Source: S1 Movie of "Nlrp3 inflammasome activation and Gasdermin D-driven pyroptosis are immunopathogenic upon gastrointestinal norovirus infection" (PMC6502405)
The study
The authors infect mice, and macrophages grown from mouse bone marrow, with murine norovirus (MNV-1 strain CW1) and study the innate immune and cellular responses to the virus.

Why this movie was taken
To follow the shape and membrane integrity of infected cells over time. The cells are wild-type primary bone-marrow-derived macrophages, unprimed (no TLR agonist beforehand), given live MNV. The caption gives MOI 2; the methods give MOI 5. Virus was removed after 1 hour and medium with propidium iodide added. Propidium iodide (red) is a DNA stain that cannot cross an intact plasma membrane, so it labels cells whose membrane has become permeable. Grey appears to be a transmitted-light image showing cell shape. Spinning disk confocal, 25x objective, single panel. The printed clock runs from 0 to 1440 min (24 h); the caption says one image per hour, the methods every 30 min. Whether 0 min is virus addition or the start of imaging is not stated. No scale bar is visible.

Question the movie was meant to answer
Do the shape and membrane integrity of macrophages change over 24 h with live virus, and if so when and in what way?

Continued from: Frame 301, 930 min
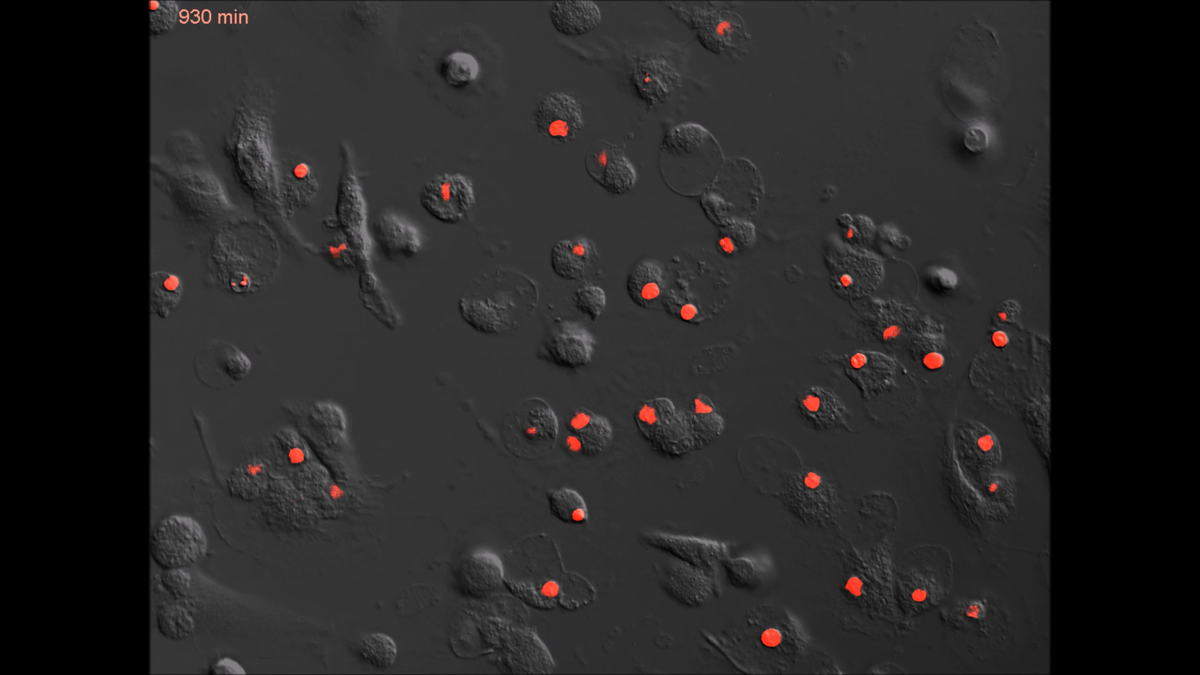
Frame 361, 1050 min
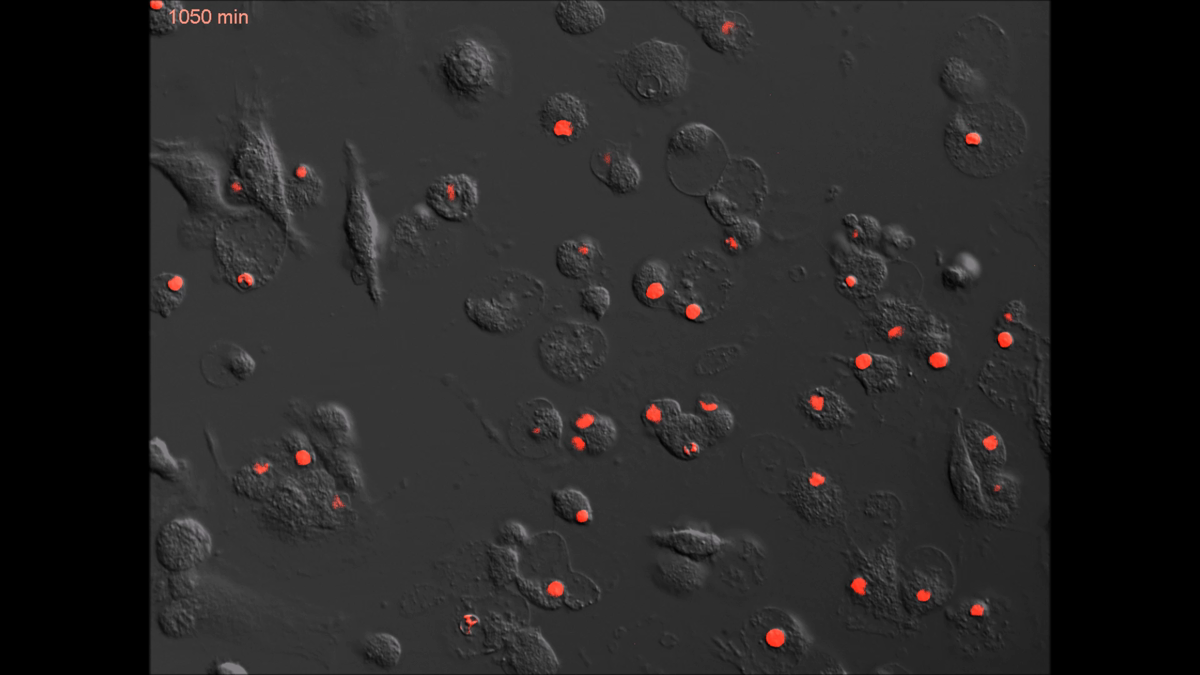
The macrophages are still dying, but the number of dye-positive sites stays near 40 because new staining is partly offset by loss of older signal, and fewer intact cells remain. Swelling can be abrupt: in the upper right, a compact dome becomes, between 990 and 1020 min, a broad granular ghost around a small stained nucleus. This fits osmotic swelling after membrane failure.

Elsewhere, propidium iodide entry comes late or patchily. In the central trio, a ring-shaped structure, probably the nucleus, is visible from 930 min but stains only at 1050 min; in the lower centre, another nucleus stays partly stained from 960 min. A central dome also swells into a flat, granular disc without dye, so dye counts probably still miss damaged cells.

A stained fragment against a surviving spindle-shaped macrophage fades by 990 min while neighbouring nuclei stay bright. Engulfment or DNA breakdown is possible, so some local clearance may persist. Two macrophages at the upper left still extend or hold processes, either uninfected or resisting death.

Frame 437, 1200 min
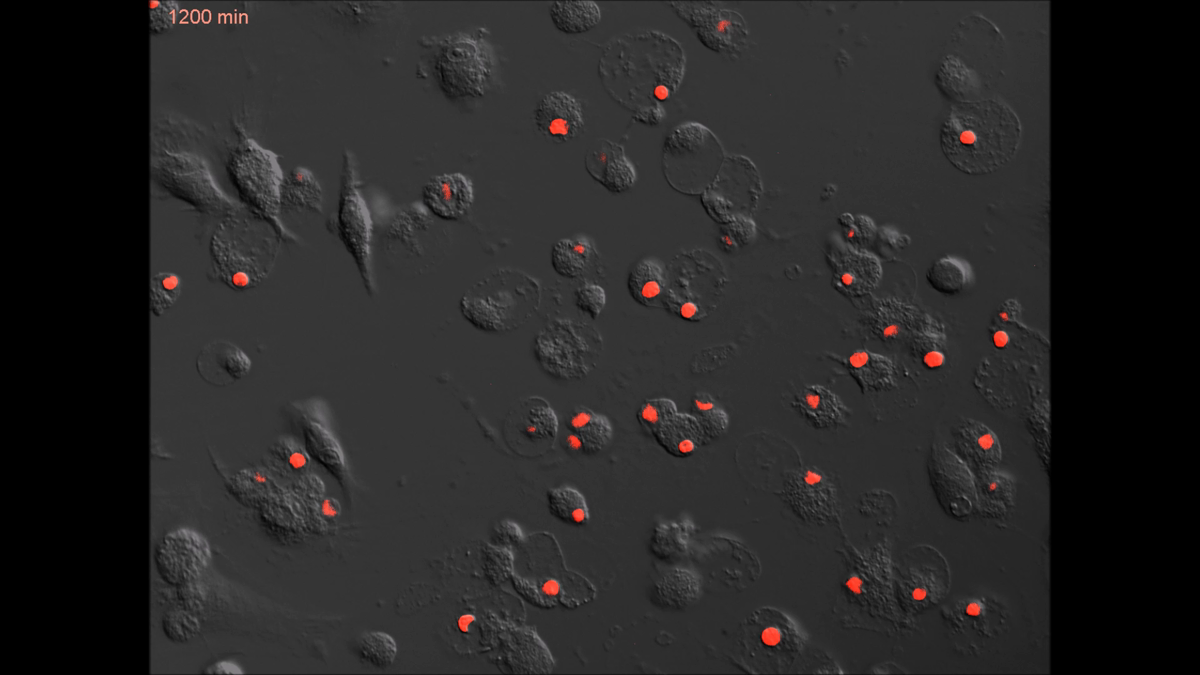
Macrophage death is slowing: only one new nucleus clearly stains in 150 min, dye-positive sites stay at about 40, and most ruptured cells barely change, although propidium iodide keeps filling nuclei that were only partly stained. In the upper centre, a broad, granular dome swells within 30 min into a thin-walled ghost, its compact nucleus speckled with dye at 1080 min and solidly stained by 1110 min. This again fits osmotic swelling with membrane failure, but gasdermin pores and secondary lysis look alike here. The slowdown probably reflects a shrinking pool of susceptible cells.

In the lower centre, a spindle-shaped macrophage retracts by 1110 min and becomes a knobbly, blebbed body by 1140 min, still excluding dye at 1200 min. That resembles apoptosis, though its end is not yet visible.

The upper-left survivors still reshape their edges, so their cytoskeletons remain active. Beside one, a stained nucleus dims by 1080 min, recovers at 1110 min and dims again by 1200 min, so it is more likely shifting out of focus as its neighbour moves than losing DNA. By contrast, the stained nucleus at the base of the paired bubble in the upper centre fades steadily while nuclei around it stay bright. No macrophage visibly takes it up, so its DNA is probably breaking down in place.

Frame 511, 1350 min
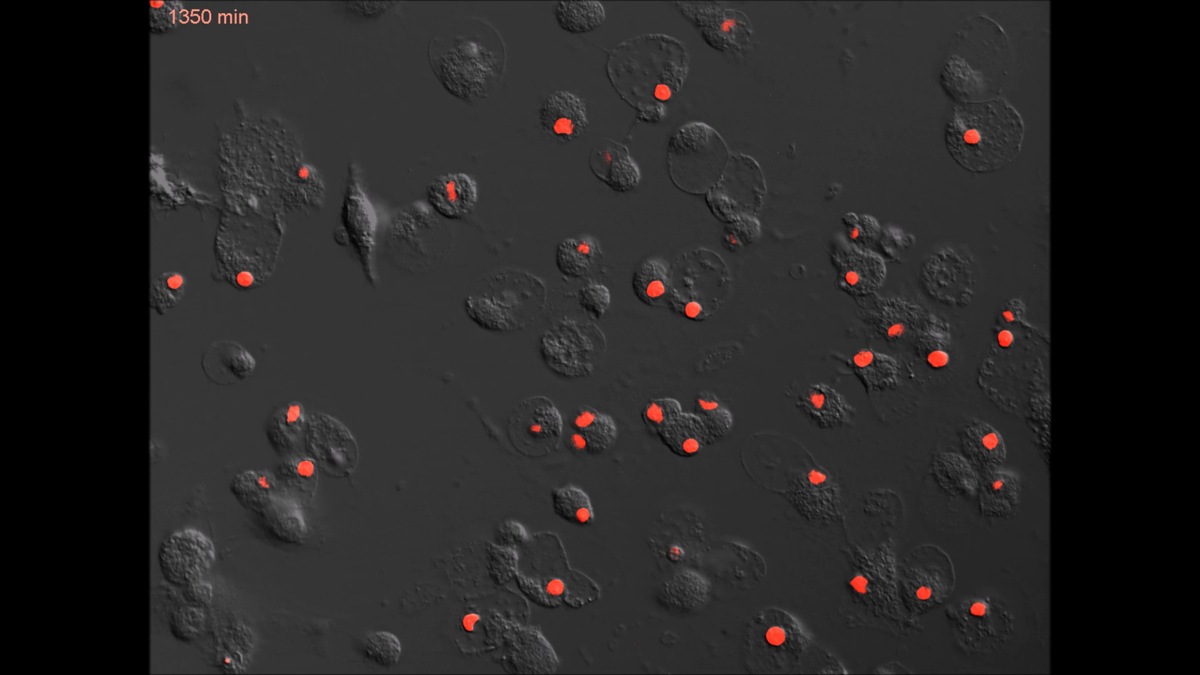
The last holdouts among the macrophages are now collapsing, so the upper-left "survivors" were mostly late rather than resistant. One draws in its processes, rounds by 1260 min, swells as a smooth-edged dome to 1320 min and is a broad, granular ghost by 1350 min. Its neighbour at the left edge stays elongated until 1320 min, then contracts into a knobbly, blebbed body by 1350 min. The spindle-shaped cell beside them still holds its shape.

A smooth dome and a tapered cell at the right become flat, granular discs, a bright dome above the survivors spreads into a thin-rimmed ghost by 1320 min, and an elongated cell at the lower left balloons by 1320 min. None of these stains, nor does the new upper-left ghost, even as dye elsewhere is rendered brighter from 1290 min. Propidium iodide therefore under-reports this damage, perhaps because entry into the nucleus lags or little intact DNA remains.

Only three nuclei newly stain. A rounded cell at the lower left fills from 1230 min and one at the bottom edge begins at 1350 min. The blebbed lower-centre cell smooths into a round body by 1260 min, then flattens around a dye speck by 1320 min. Blebbing here thus precedes rupture, which fits apoptosis with secondary lysis but does not exclude a gasdermin-driven death. Late infection is plausible; culture stress remains an alternative.

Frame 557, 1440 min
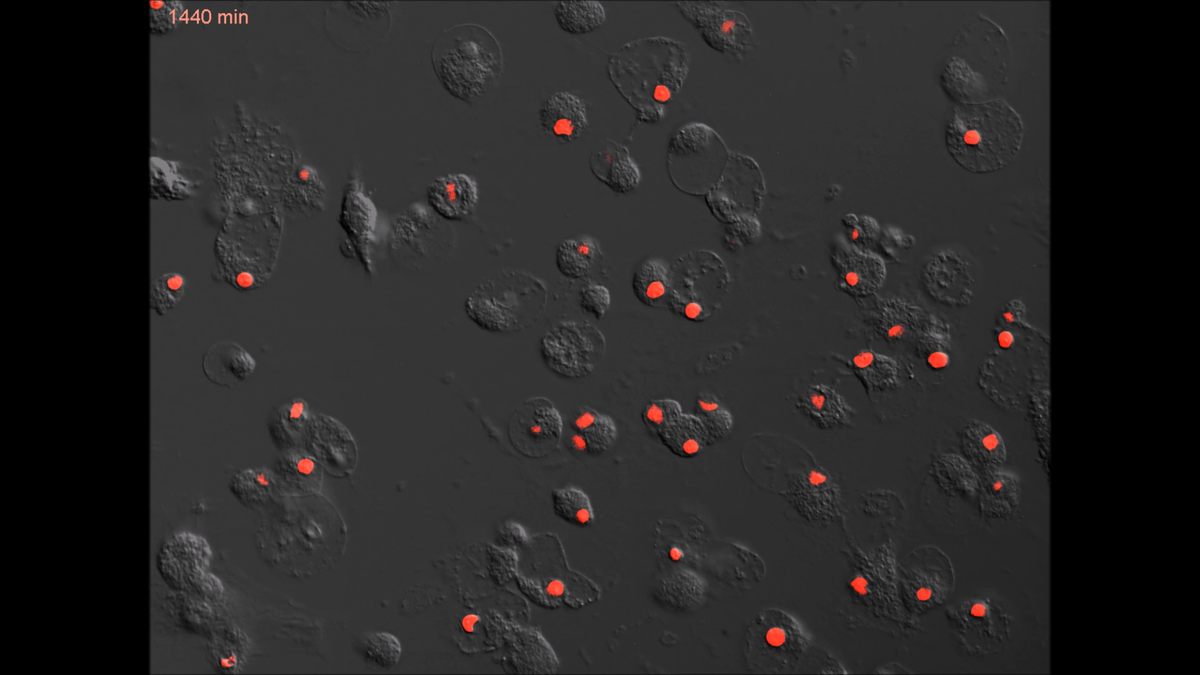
By 24 h the culture is almost entirely swollen or collapsed macrophages, and the few remaining changes repeat the earlier sequence. At the lower left, a smooth dome beside a stained cluster holds through 1380 min, then becomes a broad, thin-walled granular ghost by 1410 min without nuclear dye. The membrane has probably failed, with osmotic swelling following, but without dye entry that is unproven. In the lower-centre cell that blebbed before flattening, the dye speck fills into a compact nucleus by 1410 min, and a speckled nucleus at the bottom edge brightens too, confirming lasting permeability.

The left-edge cell withdraws its remaining processes, and the spindle-shaped cell shortens slightly with small blebs along its side. Both exclude dye, so their fate is open.

Across the movie, contraction or blebbing often precedes abrupt ballooning and propidium iodide entry. Dye entry begins by about 2 h, comes in a first wave at about 4 to 6 h and a second at about 14 to 15.5 h, and ballooning is present from about 5 h. The ending is often lytic, but gasdermin pores, secondary lysis after apoptosis and culture stress cannot be separated without inhibitors, knockouts or mock-infected cells.

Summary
Macrophages stay spread by balancing actin-driven protrusion, contraction and adhesion, and stay alive only while the plasma membrane holds its ion gradients. At 0 min the cells are flat, spindle-shaped or domed and exclude propidium iodide. They crawl and reshape by 60 min, and the first lasting dye entry appears by 120 min. A first wave of death follows: four to six new sites stain per hour at 240 to 360 min, and the first ballooned, unstained ghost is present by 300 min. New staining then slows to about one to three sites an hour up to 720 min, while contraction spreads and several cells balloon. A second wave comes between 840 and 930 min, when at least seven nuclei stain in 90 min and sites reach nearly 40. The doubling of sites between 720 and 840 min is mostly brighter display of dye, which also means early counts are underestimates. Many cells retract, become rounded or knobbly, then within one 30-min interval collapse into a granular body, often with a thin membrane bubble around or beside a small nucleus. Osmotic swelling through a leaky membrane probably drives this. New staining is rare after 1050 min, but late holdouts still collapse by 1440 min, several without dye. Viral replication is the likely trigger, and gasdermin pores or secondary lysis after apoptosis could both produce the ending.

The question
Yes: both shape and membrane integrity change, and the movie answers when and how clearly, but cause and mechanism only partly. The 0 min frame shows intact cells; 180 min shows sparse early death; 300 min shows the first wave and a clear ballooned cell; 720 min shows rounding, ballooned outlines and scattered stained nuclei; 1050 and 1440 min show a culture dominated by swollen or collapsed cells. The final form is often lytic, although shrinkage and blebbing look apoptosis-like, and apoptosis with caspase activation is known in an infected mouse macrophage line (PMC2753316). No mock-infected culture is shown, infection of individual cells is not marked, and the clock's zero is undefined. The movie therefore cannot prove that virus caused each death or name the pathway.

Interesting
1. Some ballooned cells never stain. A thin-walled bubble in the upper centre forms between 240 and 300 min and persists to 1440 min with no dye at all, and late ghosts at the right, lower left and upper left also stay unstained. Their nuclei may have lost DNA, or the membrane may have stayed partly sealed. A stained nucleus at the base of the neighbouring bubble fades almost to nothing between 930 and 1440 min while others stay bright, so DNA loss in a corpse is possible. The observation is firm, the explanation uncertain. Hoechst, annexin V and sized dextrans would distinguish these.

2. Nuclei can fill slowly. One in the central trio, one in the lower centre and one in the upper-left ghost take about 3 to 6 h to reach full staining, while neighbouring stained nuclei stay nearly constant, so this is not a change in overall dye brightness. Small or transient pores, or chromatin that resists dye binding, could explain it. Faster imaging with several dyes, in wild-type and gasdermin-deficient cells, would test it.

3. Corpses are lost early but remain late. About half of the stained sites at 360 min are gone by 480 min, one of them after breaking up on a flat macrophage, whereas nearly all those at 1050 min are still there at 1440 min. Probably too few healthy phagocytes remain late, but detachment could explain early losses and virus might also impair uptake. Adding uninfected labelled macrophages, or feeding apoptotic targets to infected ones, would separate these.

